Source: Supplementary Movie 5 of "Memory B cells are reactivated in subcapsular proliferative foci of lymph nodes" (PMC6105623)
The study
The authors use intravital two-photon microscopy of the inguinal lymph node in living, anaesthetised mice, with single-cell RNA sequencing, to study where and how memory B cells respond when an antigen is met again.

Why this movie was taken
It looks at B cells, T cells and macrophages together just beneath the capsule after a booster. Mice received SWHEL B cells (specific for hen egg lysozyme, HEL; tdTomato, red) and OT2 T cells (specific for ovalbumin, OVA; cyan fluorescent protein, labelled Tfh, follicular helper T cells), were immunised with HEL-OVA, rested at least 28 days and re-immunised; this is day 5 after the second immunisation. Injected anti-CD169 antibody marks subcapsular sinus macrophages (pink). Second-harmonic signal (SHG, blue) shows the capsule. White (COLOC) is a computed channel for overlap of T-cell and B-cell signal. One panel, maximum projection, 250 × 250 × 10 µm; clock h:mm:ss; scale bar 30 µm. The animation has more than one part, and added marks point out selected cells.

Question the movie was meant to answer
How do the T cells and B cells in this region move and behave relative to each other and to the macrophages?

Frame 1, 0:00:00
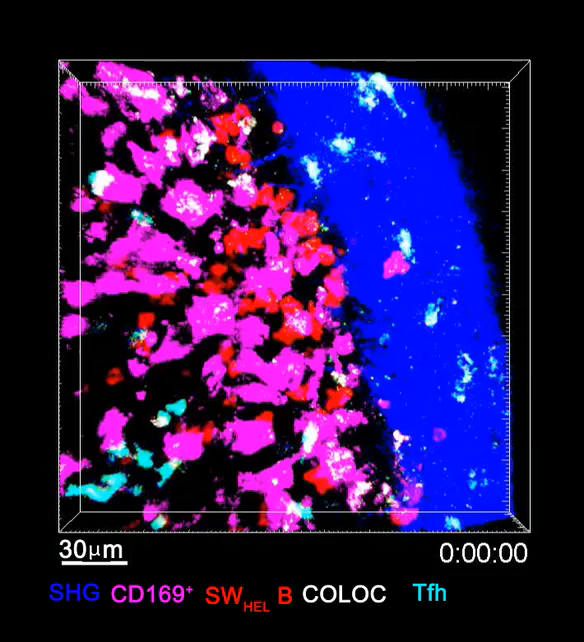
The lymph node is holding a recall response at its outer rim, where lymph-borne antigen arrives. Beneath the collagen capsule, marked by SHG, CD169⁺ macrophages line the subcapsular sinus. In other work, these cells catch particulate antigen and immune complexes from lymph and display them to B cells beneath. A B cell that takes up HEL-OVA through its HEL-specific receptor can present OVA peptide to OT2 T cells, which return help through CD40L and cytokines. The movie tests whether this exchange happens here, by following how the B and T cells move among the macrophages.

Five days after the boost, SWHEL B cells are already packed into the macrophage layer, many in clumps wedged between or wrapped around macrophage bodies near the capsule. Labelled T cells are fewer, with a loose group farther from the capsule and some beside B cells or macrophages. This places the partners within reach of each other, but a single projection through 10 µm cannot prove contact or show movement. COLOC is also an uncertain guide to T–B pairs, since much of it speckles macrophage bodies, probably from autofluorescence or ingested material. T-cell-channel signal over the capsule may likewise include autofluorescent cells.

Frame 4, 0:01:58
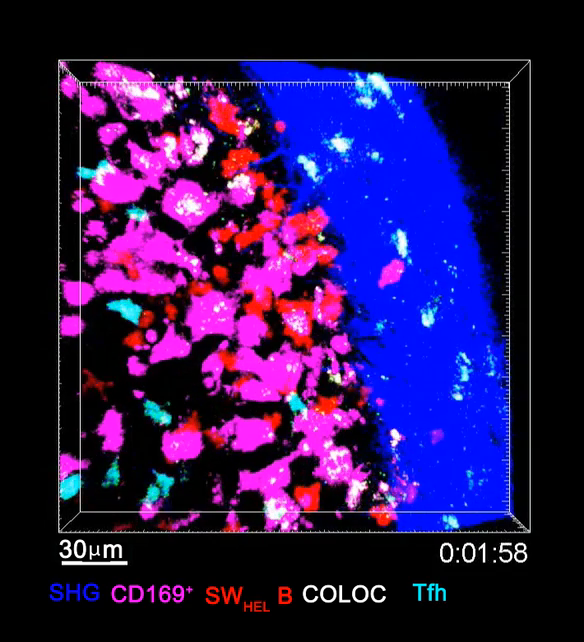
The T cells are patrolling while the macrophages hold still, so within two minutes the lymphocytes re-sort their neighbours on a fixed scaffold. T cells crawl and change shape: the loose group far from the capsule spreads apart, and one T cell moves roughly 15 µm through a gap between macrophages, typical of actomyosin-driven amoeboid migration. Its COLOC-like signal mostly goes as it leaves the macrophage it overlay; T-cell signal over CD169 would render the same as COLOC, so this was probably not a B-cell contact.

In the deeper open area, a T cell overlaps a B cell, then brightens and stretches away with one end still against it. This could be a brief antigen-checking contact, although the brightening suggests it was also rising into the imaged depth.

Most B cells near the capsule stay clustered, reshaping against macrophages; one clump remains wrapped around the same macrophage, perhaps held by adhesion or displayed antigen. COLOC speckles within macrophages and T-channel patches over the capsule barely change, strengthening the case that many are not motile T cells or T–B pairs.

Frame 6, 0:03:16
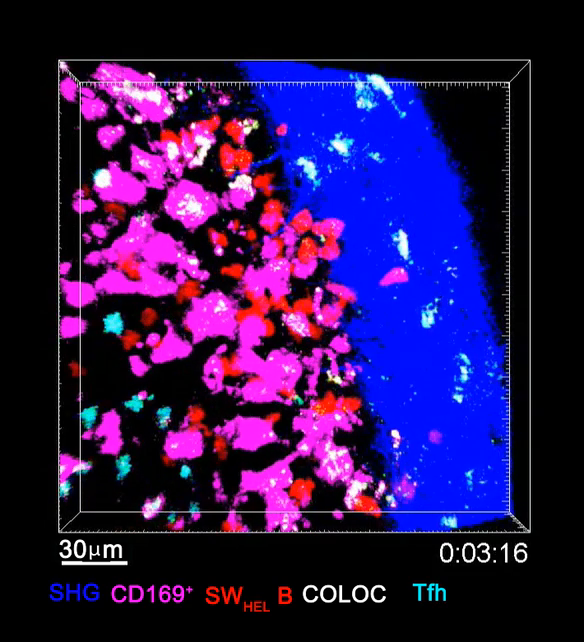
The T cells are making short visits rather than settling with a partner. The T cell that had stretched against a B cell in the deeper open area has let go: it retracts its extension, rounds up and crawls about 8 µm away in 78 seconds, while the B cell barely moves. This supports a brief contact, though I cannot tell whether help was delivered. Nearby, T cells appear and others fade within a minute or so, probably crossing the thin imaged slab in depth. Another T cell rounds up against a macrophage and fills with COLOC, yet no distinct B cell is visible there, so this is not clear evidence of a pair.

The B cells near the capsule are more mobile than my last note implied. One clump spreads along neighbouring macrophages, and the collar around its macrophage loosens, while the macrophages stay in place. B cells may therefore be crawling over macrophage surfaces, perhaps sampling displayed antigen, rather than being firmly anchored.

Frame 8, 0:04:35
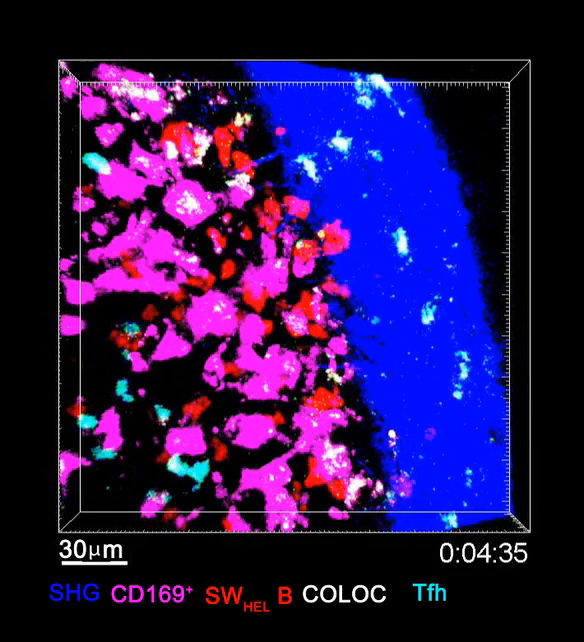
The T cells keep circulating, and contact with B cells is resuming in the deeper open area. A T cell now overlies the B cell released earlier. If it is the same T cell, it returned about 11 µm in roughly 40 seconds; its dimmer signal also allows for another T cell at a different depth. Either way, B cells may receive repeated brief visits, although overlap in projection does not prove a synapse.

Beside a deeper macrophage, two T cells appear to converge into a bright, two-lobed body. One lobe gains COLOC near a B cell, making contact possible, but brightness alone could contribute. The COLOC-filled T cell nearer the node interior instead elongates, crawls about 8 µm along its macrophage and loses most of that signal, again without a visible B partner.

Near the capsule, the B-cell clumps loosen and individual cells slip between stationary macrophages. One B cell projected over the capsule rounds up, then vanishes, probably leaving the slab. This favours active surveying over stable anchoring.

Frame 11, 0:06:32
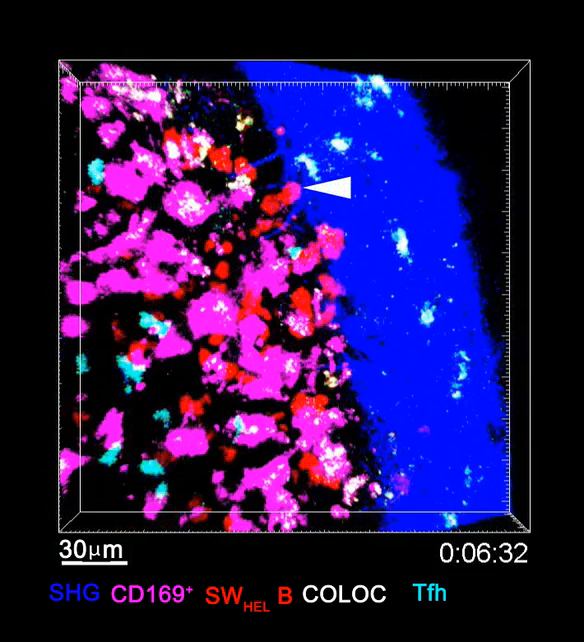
The T cells still move from partner to partner, pausing on macrophages as well as B cells. The bright two-lobed body splits within 40 seconds, supporting two touching T cells. One half then overlaps the neighbouring B cell and gains COLOC; by 6:32 a T cell, probably the same one, lies over the next macrophage about 12 µm away, without that B cell. In the deeper open area, the T cell overlying the B cell slides about 7 µm onto a macrophage and spreads there. COLOC rises against that macrophage too, so it still cannot prove T–B contact. Another T cell comes to lie beside the B cell, consistent with serial visits.

Near the capsule, T-cell signal emerges among clustered B cells, bringing possible help to the outer rim. The arrowhead marks a B cell between the macrophages and the capsule, in a space spanned by SHG strands that is probably the subcapsular sinus itself. It stays nearly still, then moves about 7 µm along the capsule's inner edge while touching a neighbour, so it seems still attached. In other work, memory B cells enter this sinus, and some move along it while others return to the follicle [PMC9072412]. Its CD169-like tint is probably SHG overlap rather than captured macrophage membrane.

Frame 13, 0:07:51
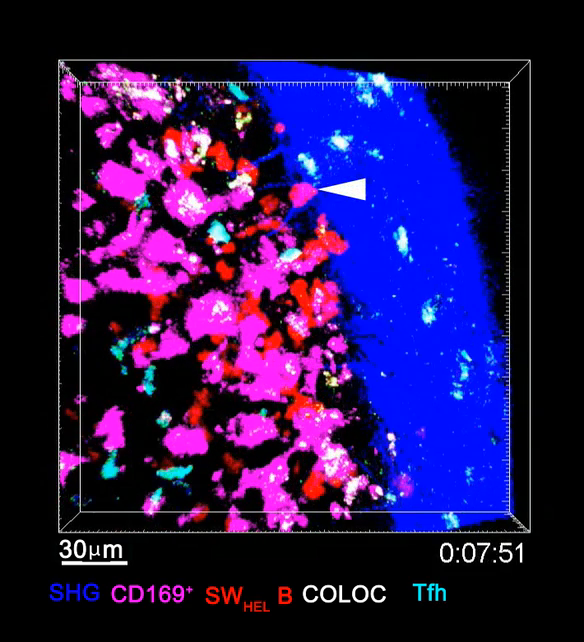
Contact between T and B cells is now more convincing near the capsule, although T cells elsewhere keep circulating. The T cell among the outer B-cell clump stays there for the full 79 seconds, broadens and gains COLOC. A second T cell emerges between nearby B cells within 40 seconds, then moves only about 3 µm, gaining COLOC over a visible B cell. Such slowing fits antigen-dependent engagement, but the projection cannot confirm a synapse.

In the deeper area, T cells leave the B cell they flanked, and two others briefly merge and separate. A T cell over a macrophage is replaced by a COLOC streak that then clears, with no distinct B cell there, so COLOC still needs a visible partner.

The arrowed B cell separates from its neighbour and crawls about 5 µm toward the capsule. Others stretch into strands between stationary macrophages, consistent with continued surveying by actomyosin-driven crawling.

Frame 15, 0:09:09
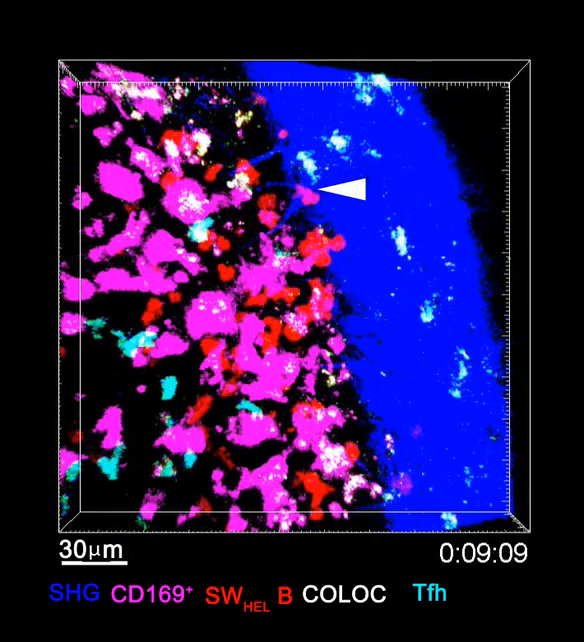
The T cells keep switching partners, and a new T–B overlap forms deeper in the node as one near the capsule ends. Beside a deeper macrophage, a dim T cell brightens, crawls about 9 µm onto the adjacent B cell and spreads there, leaving only part of that partner visible. Some of the COLOC it gains lies over macrophage processes, where T-cell and CD169 signal would look the same. This could be the start of antigen recognition, though rising into the slab may add brightness.

Among the outer B cells, one T cell thins to a faint streak within 78 seconds, by leaving either the partner or the imaged depth. The other holds for 40 seconds, then slides about 7 µm to a macrophage edge while still touching a B cell. My suggestion of antigen-dependent slowing there is therefore weaker; these look like contacts of a few minutes at most.

Between the fixed macrophages, a B-cell strand gives way to rounded cells, consistent with protrusions retracting between crawling steps. The arrowed B cell edges about 3 µm along the capsule and shrinks, perhaps moving out of the slab.

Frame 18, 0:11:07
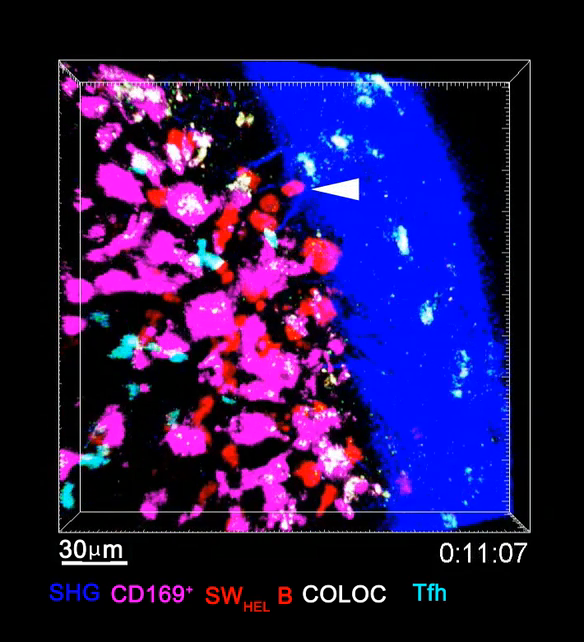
The T cells are now showing handover as well as parting. The one at the macrophage edge gains COLOC against its B cell for about 40 seconds, then stretches and peels away. By 11:07, about 13 µm on, it is branched, with one COLOC-marked end on a second B cell and another on a macrophage. Meanwhile the first B cell elongates and crawls the other way, so both partners take part in separating. This fits serial scanning, perhaps with help given in short bouts.

The T cell that had thinned to a streak seems to brighten and reach a B cell nearer the capsule, so it may have dipped in depth rather than left. Deeper in, the new T–B overlap breaks up within 40 seconds: two T cells separate, and one flattens along a macrophage where COLOC has no visible B partner. Another T cell crawls about 16 µm and fades.

The arrowed B cell did not leave the slab, as I had suggested it might; it crawls about 8 µm, backing off the capsule.

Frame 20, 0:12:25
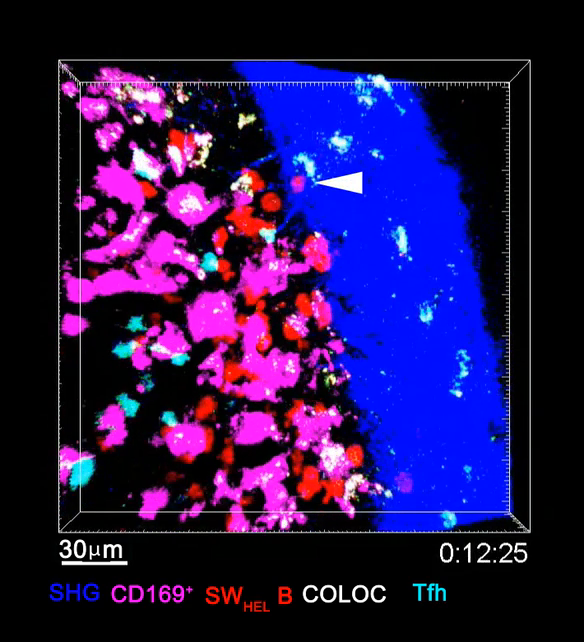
The T cell near the capsule is consolidating its handover contact rather than moving on. Over 40 seconds it withdraws the arm that reached the macrophage and elongates against its second B cell. It then rounds up, keeping a thin COLOC rim at their border. Holding one partner for about 79 seconds while giving up the other fits preferential, probably antigen-dependent engagement, but is too brief to show stable help.

The B cells also remodel the contact zone. Closer to the capsule, a B-cell strand divides, and its upper part spreads toward a neighbouring B cell to form a clump beside a nearly stationary T cell. That T cell could therefore meet several B cells without travelling.

Deeper in, two T cells appear to touch, then part within 40 seconds, while another brightens and crawls about 8 µm toward a macrophage, so searching continues there. The arrowed B cell turns back toward the capsule, moving about 3 µm; its dimming and smaller profile suggest it is leaving the slab.

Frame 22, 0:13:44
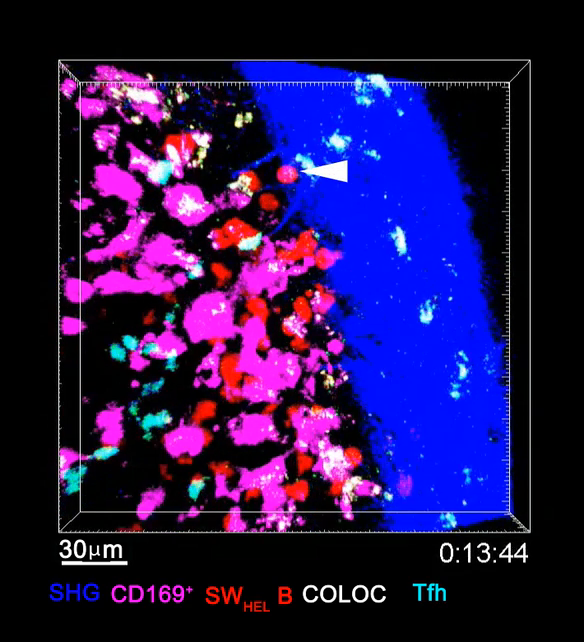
The T cells are dividing between release and engagement near the capsule. The T cell I described as consolidating its handover contact lets go within 40 seconds: a gap opens to its B cell, and it slides about 5 µm onto a macrophage and dims. That was another short visit, so my reading of preferential engagement was premature.

The nearly stationary T cell beside the outer B-cell clump now moves with it. As the clump gathers inward, the T cell stretches, follows for about 7 µm, rounds up against the B cells and fills with COLOC beside visible partners. Moving together fits adhesion better than chance overlap; in other work, antigen-engaged T–B pairs also travel together, led by the B cell [PMC8528402].

Deeper in, a bright T-cell body separates into two that crawl apart, and another T cell emerges near B cells, so searching continues. The arrowed B cell did not leave the slab: it brightens and becomes nearly circular, having been irregular or elongated before, and shifts about 6 µm off the capsule in 40 seconds, then pauses. Rounding suggests that it has loosened its hold, so movement of fluid in the sinus could be shifting it as well as crawling.

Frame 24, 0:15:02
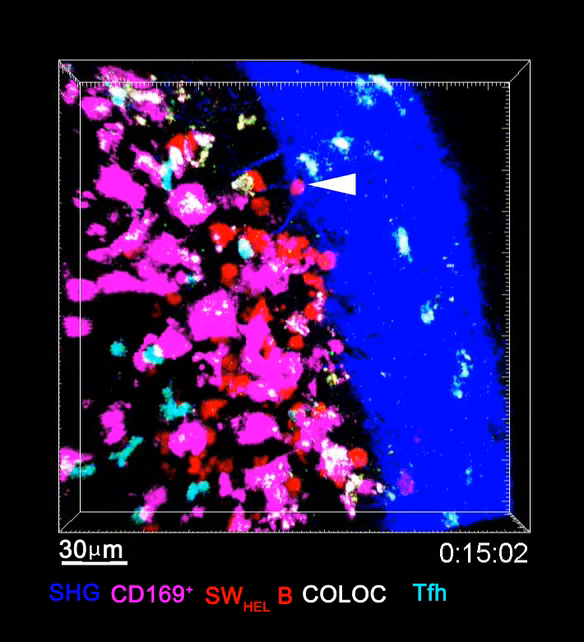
The T cell near the capsule keeps its B-cell contact while the B cells around it rearrange. Over 79 seconds the outer clump opens into two groups, and this T cell shifts only about 4 µm, elongates between them and stays against one. It loses most of its COLOC while the visible contact remains, so COLOC loss alone need not mean release. Adhesion may be holding this pair, though a synapse remains unproven.

Deeper in, T cells line up briefly across a macrophage, then separate within 40 seconds; the one left there keeps COLOC with no distinct B partner. Two others converge into a branched cluster near a B cell, and another stretches and crawls about 8 µm, so searching continues.

B cells are also moving: one elongated body resolves into rounded parts, and dim B cells emerge around a deeper macrophage, probably entering the slab. The arrowed B cell, still nearly circular, swings about 6 µm back to the capsule in 40 seconds, then pauses and shrinks in profile. A round cell going to and fro over the same few micrometres may be loosely tethered and rocked by lymph; in other work, lymphocytes attached to the sinus floor flutter in the flow [PMC5017864]. Crawling with reversals would also fit.

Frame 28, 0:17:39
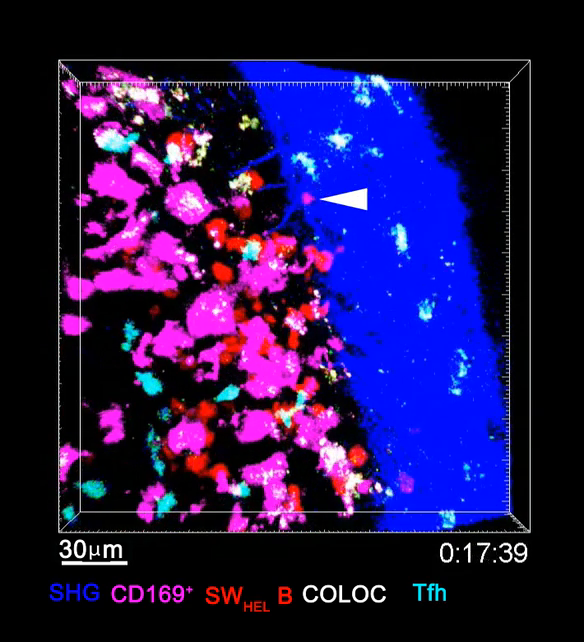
The T cells now show both behaviours: a longer hold beside B cells near the capsule and rapid scanning deeper in. The outer T cell shifts only about 3 µm, regaining COLOC as a B-cell strand forms around it. Having stayed beside B cells for over five minutes, it corrects my earlier limit of "a few minutes at most", though its partner may have changed. Antigen-dependent adhesion could slow it, but a synapse remains unproven.

Farther along the capsule, another T cell brightens, then lengthens across visible B cells with COLOC, probably starting a new contact.

Deeper in, the branched cluster splits; one T cell overlaps the B cell for about a minute, then slides off while that B cell stays put. Another leaves its macrophage, crawls about 13 µm toward the next one and loses COLOC with the overlap, again showing that macrophages contribute to that signal.

The arrowed B cell stays rounded and almost still for two minutes, then shifts about 5 µm along the capsule in the last 40 seconds while its profile halves, probably because it is sinking out of the slab.

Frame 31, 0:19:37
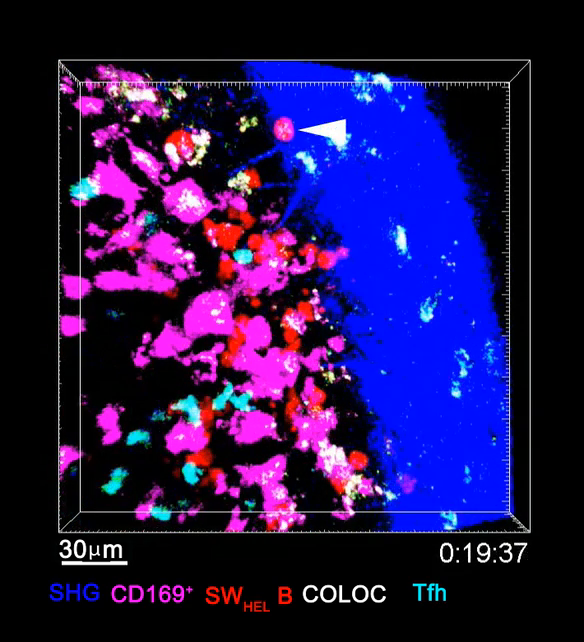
The T cells are concentrating on the B cells around one deeper macrophage, through new arrivals and a response by the B cells themselves. One T cell crawls about 20 µm in two minutes and ends between B cells on that macrophage, gaining COLOC with visible partners; another brightens against B cells on its far side. A third barely moves while a B-cell strand reaches toward it and withdraws within 40 seconds, so B cells may also probe for T cells.

The contact I called new farther along the capsule breaks within 80 seconds: that T cell crawls about 23 µm inward and meets the third T cell. By contrast, the outer T cell near the capsule stays beside B cells, now for over seven minutes, though it rounds up and loses COLOC.

The arrowed B cell nearly fades, then a round, larger profile is marked 23 µm along the capsule 40 seconds later, and 11 µm farther on after another 40. The first step, about 35 µm/min, is over three times the average for T cells crawling in lymph nodes [PMC4865483]. If it is the same cell, it has probably come loose and been carried along the sinus by lymph; fading between the two positions leaves a different cell possible.

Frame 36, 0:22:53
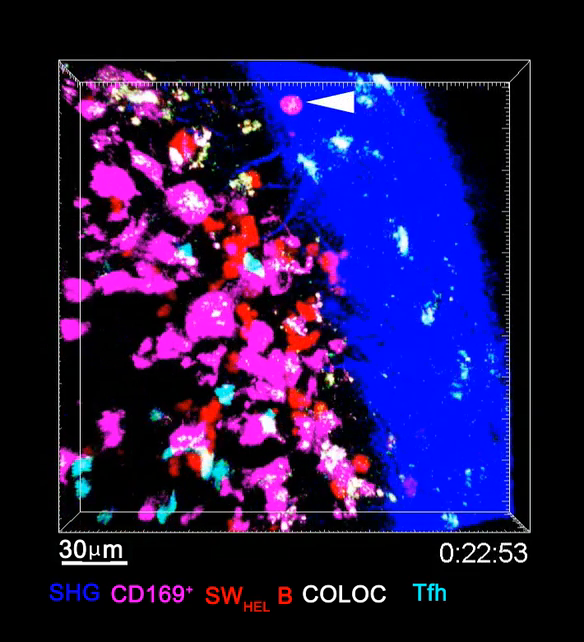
The T cells keep concentrating on the B cells around the deeper macrophage, and contacts there now last through several reshapings. The T cell that had travelled there slides across that macrophage in about 80 seconds; its strong COLOC-like signal is uninformative where it overlies CD169. It then probably becomes the elongated T cell pressed for the last 79 seconds against a B cell on the far side, with COLOC beside a visible partner. Staying with the B cells of one macrophage after crossing so much ground fits engagement better than passing overlap, though T-cell identities blur in the crowd.

The neighbouring T-cell pair separates. The remaining cell crawls to another B cell, nearer the capsule, shows COLOC at their border, then backs off within 40 seconds. COLOC also fills a T cell over the adjacent macrophage without a visible B cell.

Near the capsule, the outer T cell regains COLOC among remodelling B cells, now beside them for over ten minutes; sustained adhesion is likely, help unproven.

The arrowed B cell, still round, lingers for two minutes, then moves about 14 µm along the capsule in 80 seconds. That pace is within crawling range, so this step alone does not separate crawling from slow carriage in the sinus.

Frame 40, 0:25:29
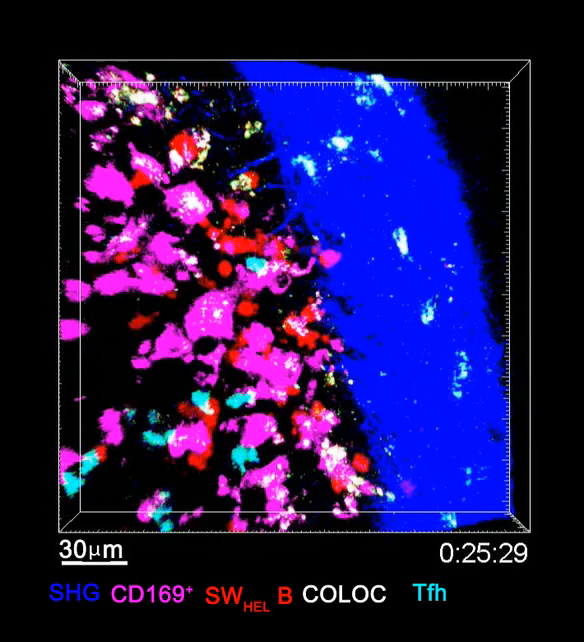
The T cells are redistributing again: one contact beside the deeper macrophage dissolves while another forms with a new B cell. The elongated T cell first spreads along the border between its B cell and the macrophage. By 24:11 T-cell signal, probably the same cell, lies on the macrophage's interior-facing side, and by the end it slides clear, losing COLOC. It has left that B cell but lingered on the macrophage, so longer help there is unproven. A second T cell crawls about 12 µm from the same B cells.

The T cell that had just backed off a B cell nearer the capsule does not return to it. It moves instead to a B-cell strand on the deeper macrophage, touches it by 23:32, overlaps it with strong COLOC by 24:11, then holds for 79 seconds. The first B cell stays about 20 µm away, so this is a handover between partners, in keeping with serial scanning. The COLOC-filled T cell on the next macrophage loses that signal within 40 seconds as it crawls off.

Near the capsule, the outer T cell barely moves while B cells regroup around it, now about 13 minutes beside them; adhesion still looks likely.

The arrowed B cell jumps about 22 µm along the capsule in 40 seconds, pauses at the field's edge, then disappears. A rounded cell moving at 33 µm/min and leaving along the sinus is best explained by lymph carrying it away, though flow itself is not labelled.

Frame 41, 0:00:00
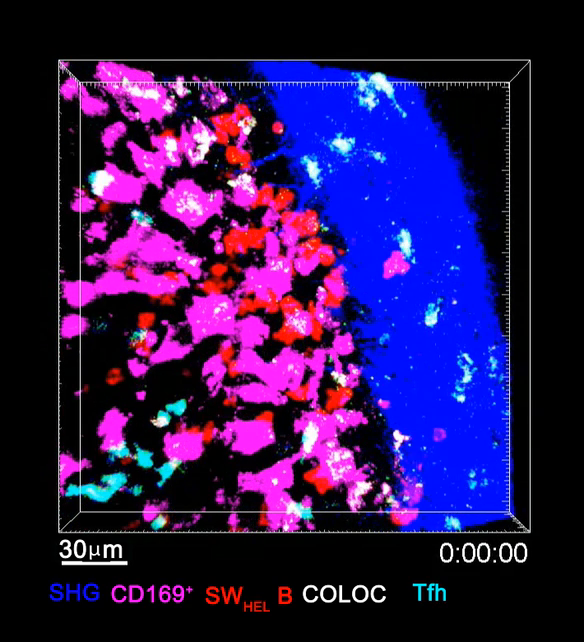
The clock has returned to zero, so this is the opening state replayed, not cells rearranging in one step. Set against 25:29, it separates a fairly stable macrophage scaffold from lymphocytes that redistribute over it. Many large CD169⁺ macrophages keep recognisable positions, and one near the capsule has B cells around it at both times, although its fuller opening collar is partly open by the end. That site may keep attracting B cells, perhaps through adhesion or displayed antigen, even if individuals exchange.

T cells begin mostly as a loose deeper group; by the end some lie among B cells on the deeper macrophage and one lies near the capsule, consistent with continued searching. T-channel patches over the capsule persist, further suggesting resident or autofluorescent cells.

The rim's B-cell band is denser at the start, but some CD169 signal there also disappears later. Depth drift may therefore explain part of the loss, and my earlier picture of wholly fixed macrophages was too simple.

